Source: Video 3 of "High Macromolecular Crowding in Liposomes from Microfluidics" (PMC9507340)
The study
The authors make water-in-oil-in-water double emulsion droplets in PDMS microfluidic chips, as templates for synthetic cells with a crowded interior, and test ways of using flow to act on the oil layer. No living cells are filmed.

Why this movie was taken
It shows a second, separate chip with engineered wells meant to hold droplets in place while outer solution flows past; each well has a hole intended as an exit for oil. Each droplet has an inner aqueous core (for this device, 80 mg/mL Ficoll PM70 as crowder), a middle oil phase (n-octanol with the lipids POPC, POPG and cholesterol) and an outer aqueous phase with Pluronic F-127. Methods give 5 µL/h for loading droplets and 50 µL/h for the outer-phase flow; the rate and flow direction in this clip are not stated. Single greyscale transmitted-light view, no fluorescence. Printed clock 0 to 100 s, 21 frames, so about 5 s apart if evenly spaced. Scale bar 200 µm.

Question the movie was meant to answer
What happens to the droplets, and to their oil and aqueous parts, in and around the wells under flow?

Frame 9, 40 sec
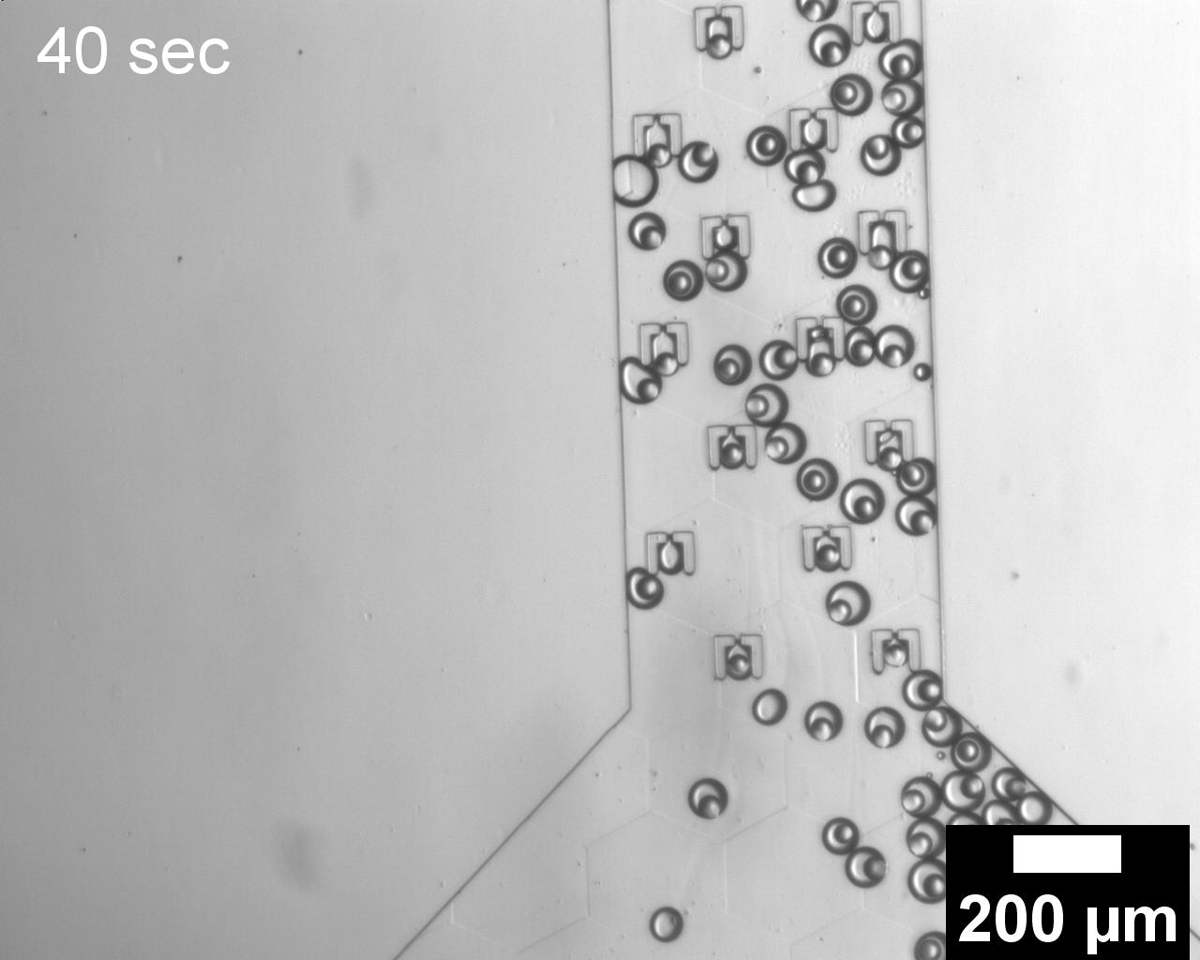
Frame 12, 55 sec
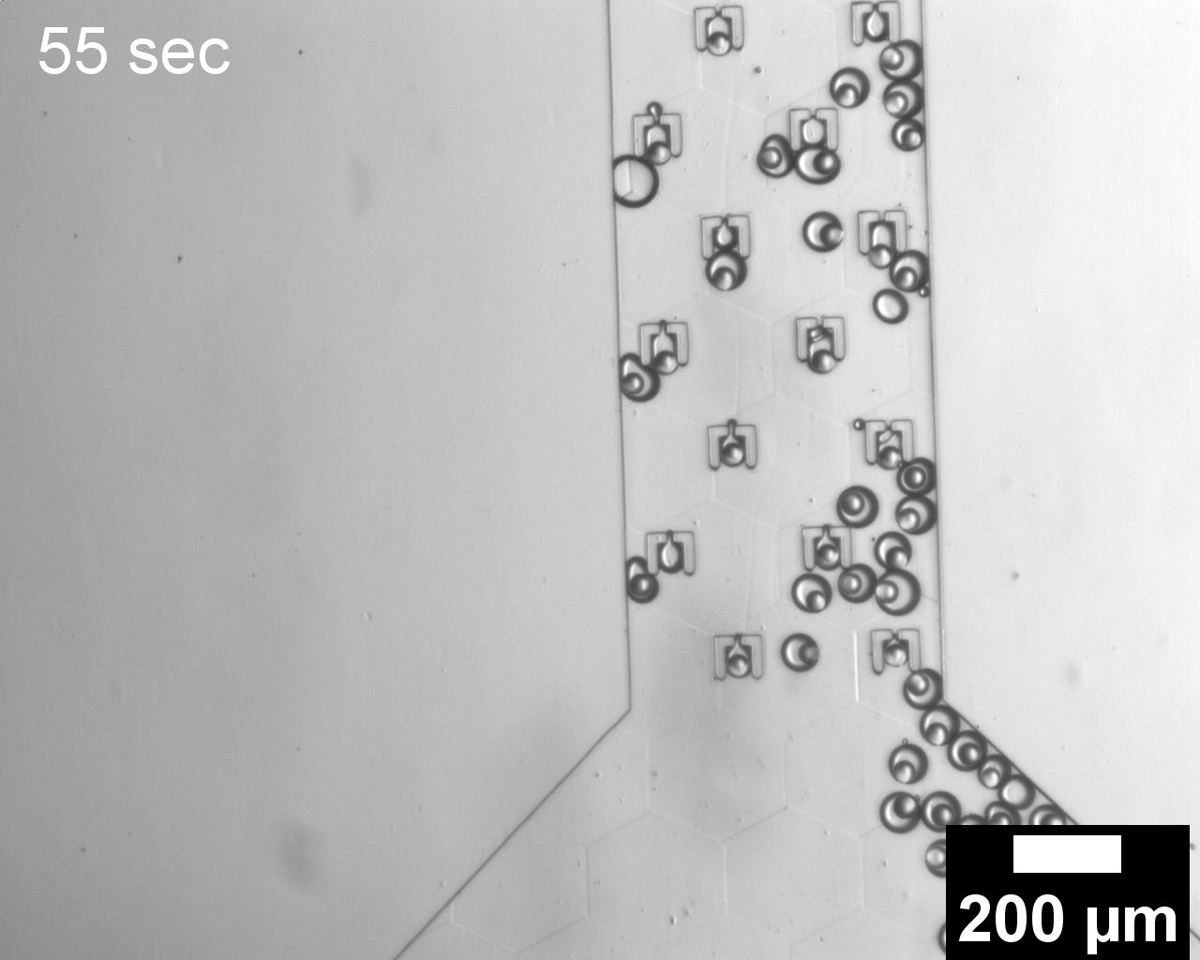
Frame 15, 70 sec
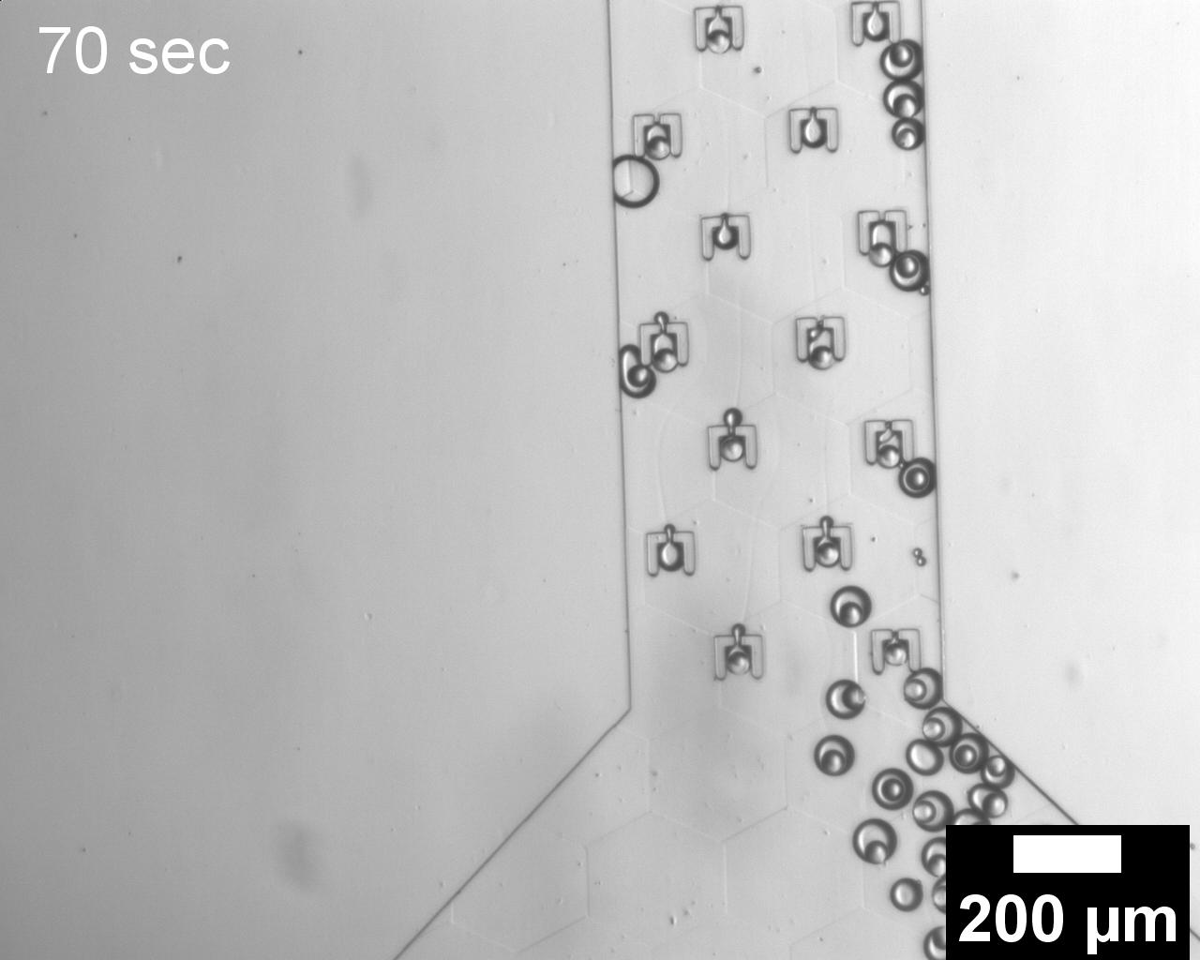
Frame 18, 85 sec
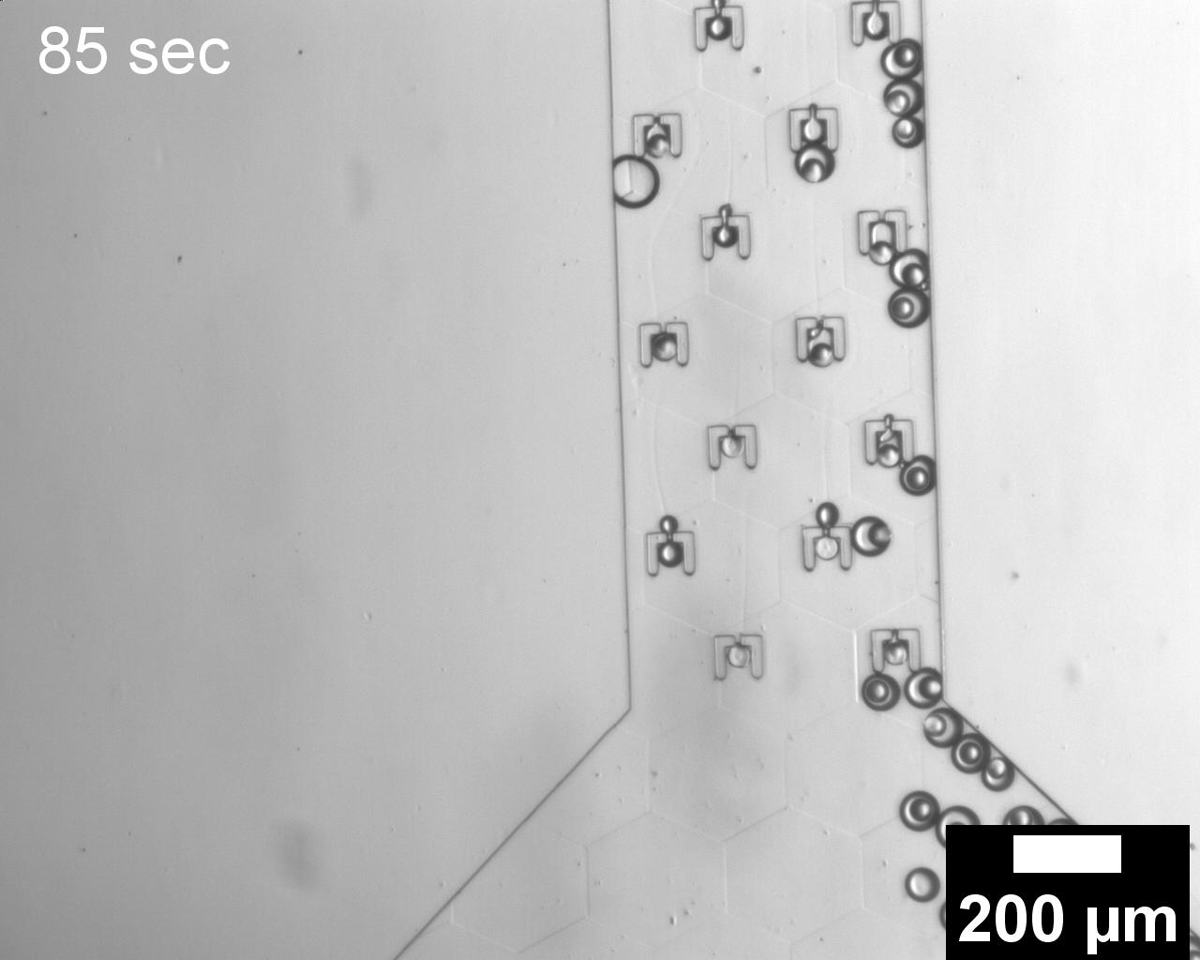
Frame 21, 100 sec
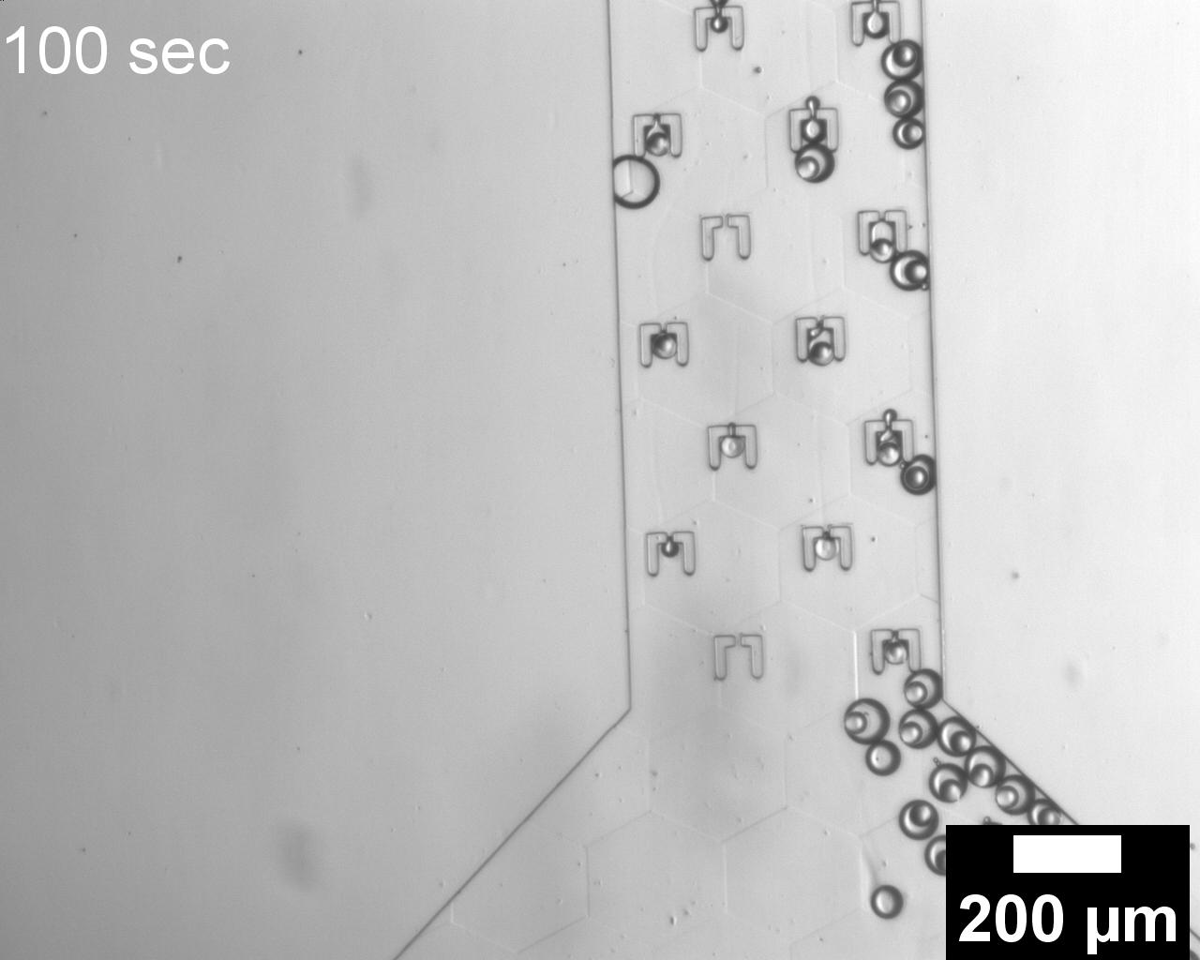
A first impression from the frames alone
Oil can be stripped from a held core, but the stripped cores differ in lifetime. Frames: dark material leaves the body as a bead grows at the hole, leaving a thin-edged pale sphere. Two spheres persist to 100 s, while the third is present with its bead at 80 s, without it at 85 s and absent at 90 s, with no visible remnant in its well. Inference: the dark material is octanol and the sphere is the Ficoll core. The lost core may have burst, or escaped through the hole or mouth. Retained oil may stabilise survivors. The boundary could be a bilayer or a thin oil film; greyscale cannot tell.

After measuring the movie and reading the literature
Trapped droplets shed oil; one core then disappears
In 3 of 10 trapped water-in-oil droplets nearly all the visible oil was pushed out through a small hole, leaving a pale ball that stayed to the end of the film in two wells and vanished within 10 seconds in one; the oil shedding is what the chip was built for, and three cases cannot show a real difference in lifetime.

What caused one core to vanish, and what wall the pale spheres have, cannot be tested in this greyscale movie with 5 s gaps. What can be counted is this. Of 14 wells, 10 held a droplet with a core at 60 s. By 100 s, 5 of these 10 had shed an oil bead, 3 had become pale spheres, 8 still held a core and 2 did not.

The three pale spheres are as the first reader described. Each bead grows to about 43-44 µm, the dark area in the well collapses over the same frames, and a sphere of 44-47 µm remains while the bead is still attached. A well that grew no bead kept its dark area. The first-row sphere is seen alone once, at 85 s, and its well is empty from 90 s. The other two keep their rims to the end. Calling the dark material octanol and the sphere the Ficoll core is inference, but strong: sizes match, and coreless drops keep thick dark rims.

The stripping is in the source paper. Figure 6F shows it step by step, and the text says vesicles formed by the intended pathway with variable yield. Individual fates are not given in the passages, figures and supplement read.

The difference in fate is thin. The second-row survivor was followed for only 10 s without its bead; the lost one lasted less than 10 s. Losses were 1 of 3 stripped and 1 of 7 unstripped cores, so no link to stripping shows. The unstripped case is itself uncertain: it could be a replacement by a coreless drop, since such drops pass by and that well had been empty at the start.

Protection by retained oil is not supported. Raw counts of the dark plug do favour it, but the lost sphere lay in a field of lower contrast, and the corrected amounts do not separate the three. The oldest survivor was still pushing oil through its hole, so it was not yet oil-free.

Rupture is the leading guess for the lost core, about 55%. No loose pale sphere was found at 90-100 s by a search that does detect the held ones, and the hole is drawn at 10 µm. A related octanol system ruptures at 5% Pluronic without glycerol. Against it, no leak was imaged and most cores survived in the same fluid. Exit through the hole or the mouth remains possible.

Neither other movie has traps. A real but expected result: low interest.

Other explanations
1. C squeezed through the hole whole or breaking there, about 20%. For: flow direction; the plug left too; the coreless captive in r5c went through between f19 and f20. Against: 44-47 µm core, 10 µm drawn hole; no sphere downstream.
2. C left by the mouth, about 20%. For: free droplets pass close (one near x837,y655-680 at f19) and captives can be exchanged: r7c was empty at f1 and filled by f8. Against: nothing touches C at f18; outlet beads show inward flow; no loose pale sphere at f19-21, with 5 s gaps.
3. Optical fading, about 5%. Against: walls stay sharp and the plug is gone.
4. Retained oil stabilises A and B (first reader): not supported. Raw plug counts lean for it (74 and 75 against 29); contrast correction removes that. r7c lost its core with oil abundant, if it is the same droplet. Three wells cannot refute it either.
5. Bilayer or thin oil film: cannot tell. A's second extrusion shows it was not oil-free at 80 s.
6. Pale sphere is oil: under 5%. Coreless drops keep thick dark rims.
7. r7c is a replacement and not a core loss: about 25%. For: at least three loose coreless-looking drops pass (f16, f19, f20). Against: its outlet thread is already past the frame edge at f17, continuing the thread of f16, while other captives need many frames to extrude that much.

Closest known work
Nearest: PMC9507340 (source, opened): same stripping in the same wells. Left as new: only individual fates in one movie (1 of 3 stripped and 1 of 7 unstripped cores lost).
PMC13102286 (opened): octanol double emulsions rupture at 5% P188 without glycerol and leave free octanol drops; partly dewetted states can persist. Same kind of failure; different Pluronic, lipids, size (about 16 µm) and flow, no wells of this type described in the passages read.
PMC4735860 (opened): octanol pocket splits off to give 5-20 µm liposomes, tested with alpha-hemolysin; spontaneous, some flow shear, no trap seen in the passages read.
PMC13014223 (opened): oil pocket detachment needs mechanical force or flow; ruptured emulsions counted as loss; hexanol and paraffin oil.
PMC8609574 (opened): vesicles much larger than a constriction rupture when crossing it.
PMC11618511 (not opened, abstract opening only): double-emulsion purification.

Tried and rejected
Circle fits after bead loss locked on internal rings (28-39 µm; A also 46-47): discarded. Bead boxes contaminated by passing droplets or walls (early A and B; most of r4L, r5c, r2L): not used. First dark-pixel box partly missed C's plug: replaced. Raw plug count favoured 'oil protects survivors' (C 29 against 74 and 75); the contrast-corrected count did not. Codec-ghost test did not explain C's smudge, so it stays unexplained. Loose pale core search, run with the held spheres as positive control: none at f19-21. Link between stripping and loss: none (1 of 3, 1 of 7). r7c was first taken as a clear second core loss; downgraded because coreless drops circulate and this well was empty at f1.

